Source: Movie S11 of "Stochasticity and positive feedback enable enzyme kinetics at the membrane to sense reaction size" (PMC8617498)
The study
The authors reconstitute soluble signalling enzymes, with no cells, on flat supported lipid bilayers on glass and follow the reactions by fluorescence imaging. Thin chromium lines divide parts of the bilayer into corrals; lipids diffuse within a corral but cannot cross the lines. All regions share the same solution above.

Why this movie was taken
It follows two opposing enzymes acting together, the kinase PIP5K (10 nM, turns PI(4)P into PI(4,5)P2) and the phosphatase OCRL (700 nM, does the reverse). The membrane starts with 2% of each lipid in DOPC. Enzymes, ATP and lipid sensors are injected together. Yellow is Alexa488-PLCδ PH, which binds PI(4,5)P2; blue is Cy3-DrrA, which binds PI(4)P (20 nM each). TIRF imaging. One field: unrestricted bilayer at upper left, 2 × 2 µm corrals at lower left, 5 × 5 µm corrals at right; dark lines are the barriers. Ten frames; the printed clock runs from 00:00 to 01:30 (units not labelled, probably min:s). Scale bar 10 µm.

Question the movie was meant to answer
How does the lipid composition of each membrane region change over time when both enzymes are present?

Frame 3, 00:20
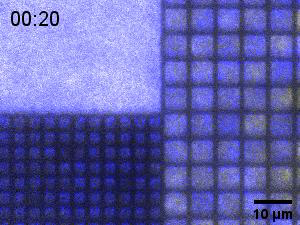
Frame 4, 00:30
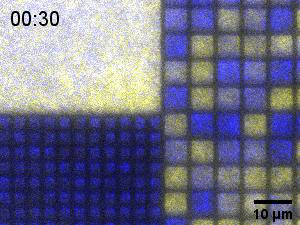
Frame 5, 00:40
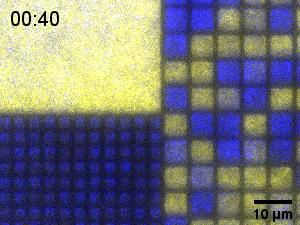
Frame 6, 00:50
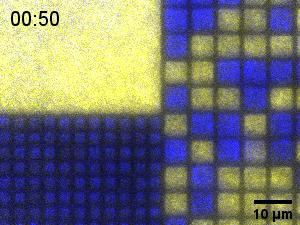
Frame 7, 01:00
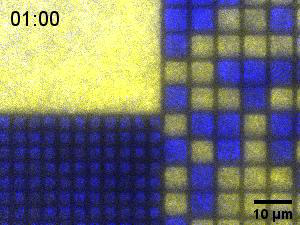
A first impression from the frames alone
Fate depends on compartment size: open bilayer PI(4,5)P2-rich, 2 µm corrals all PI(4)P-rich, 5 µm corrals split about 23 to 17. Seen: the three membrane regions share enzymes and starting lipids but end differently, and none of about 77 small corrals becomes PLCδ PH-rich. Established: PIP5K binds PI(4,5)P2, giving positive feedback. Inference: independent single kinase footholds per area would predict roughly ten PI(4,5)P2-rich small corrals. The shortfall therefore suggests that several kinases must accumulate together, that confinement weakens kinase feedback, or that the metal edge reduces usable membrane. The size effect is probably the paper's own result; the shape of its size dependence, and why it falls to zero, are less settled.

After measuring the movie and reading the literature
Membrane patch size decides which enzyme wins
In this one movie, under the same two opposing enzymes, a large artificial membrane ended rich in one lipid, 5 µm patches split 23 to 17 between two lipids, and all 77 measured 2 µm patches ended with the other lipid, as the source paper already reports, plots and explains.

First, what could not be tested: nobody counted kinase molecules in these corrals, and metal edge was not varied at fixed area. The cause below rests on controls and on the paper, not on this movie alone.

What is seen is clear. One field ends with 23 of 40 complete 5 µm corrals PI(4,5)P2-rich and 17 PI(4)P-rich; 0 of 77 measured 2 µm corrals is PI(4,5)P2-rich, and the single open region is PI(4,5)P2-rich. The 23 does not depend on threshold. The small corrals are readable: their yellow signal is plain in frame 1 and then falls threefold. At 00:20 every region is PI(4)P-rich; the open bilayer and 23 corrals recover, small ones do not.

Independent single-hit seeding would give about 10 yellow small corrals. Zero has probability 3e-5, or 0.0015 at the unfavourable limit of the 5 µm split, and measured lit areas do not rescue it. Fig. 4D, read by eye, agrees in 4 of 4 comparisons between 25 and 4 µm² but not throughout 400 to 100 µm². Nor is zero absolute: Fig. 4C shows a few yellow 4 µm² corrals.

The best explanation is weakened kinase feedback in small areas. Alone, enzymes with feedback are slower in 5 µm corrals: PIP5K in 23 of 23, engineered DrrA-OCRL in 23 of 23. Enzymes without it are not: OCRL 0 of 23, truncated PTEN 0 of 23. These four movies argue against a general barrier effect. A kinase-specific edge effect stays open.

Some results fit less neatly. Truncated PTEN was earlier in 22 of 23 corrals in my raw traces, where the paper shows no difference. SOScat, described as having feedback, shows little size dependence, so feedback alone is insufficient; the paper adds that binding must lag behind the changing membrane. My toy model did not match all three regions. Starting colour correlates weakly and negatively with final yellow, unexplained.

The source paper reports the finding. Its text describes this movie in the same three parts and notes the absence of yellow 2 µm corrals; Fig. 4C,D is the size series the first reader proposed. The nearest other paper opened, on PIP5K dimerization, supports cooperative recruitment. What is left is a corral count and a single-hit test over one size step: a small re-analysis, not a discovery.

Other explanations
1. Metal edge reduces usable membrane or inhibits kinase (about 7% as main cause). For: edge per area rises as size falls and was never varied alone. Against: OCRL and PTEN without its binding domain are not slowed in corrals (0 of 23 and 0 of 23 later); lit-area ratio is 0.19, no smaller than nominal 0.16, while about 0.045 would be needed for P(0)=0.05. A kinase-specific edge effect is not excluded. 2. One-hit seeding proportional to area (about 1% between 25 and 4 µm²). Against: checks. For: 400 to 100 µm² at 5 nM is near proportional. 3. Small corrals unreadable (below 1%). Against: frame 1 yellow signal and yellow 4 µm² corrals in Fig. 4C. 4. Flow, mixing or starting difference (about 2%). Against: all regions dip together and fates are unclustered. For: frames 1-2 colour correlates negatively with later yellow (r=-0.24, -0.42), unexplained, but opposite in sign to a head start.

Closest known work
PMC8617498 (source, opened): same experiment, result and explanation; left over only the corral count for this field and the one-hit test. PMC9470164 (PIP5K dimerization, eLife 2022, opened): cooperative PI(4,5)P2 binding and dimerization strengthen feedback and geometry sensing; same kinase, but the pattern experiments that I read oppose it with DrrA-OCRL, a phosphatase with feedback. PMC3213192 (density-dependent switch, 2011, opened): theory of feedback with finite molecule numbers; no corrals or opposing enzyme pair of this kind. PMC4687633 (confinement size sensed by clusters, 2015): not opened, abstract opening only. Hansen et al. 2019 PNAS: not found in search, not opened; the source says it had the opposite size preference when both enzymes have feedback.

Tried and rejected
Spatial clustering of fates: none (p=0.90). Starting colour as a head start: sign is opposite. Undetectable small corrals: rejected. Threshold choice: no effect on 23 of 40. Smaller usable area: lit-area ratio 0.19. General slowing by barriers: rejected in S3 and S4. Toy simulation: failed to match all three regions, not used as evidence for molecule number. Corrections to my first draft: lower lit fraction in the 2 µm array mostly reflects its geometry and is no longer counted for the edge rival; the steep area law is narrowed to 25-4 µm². Fig. 4D values are by eye.

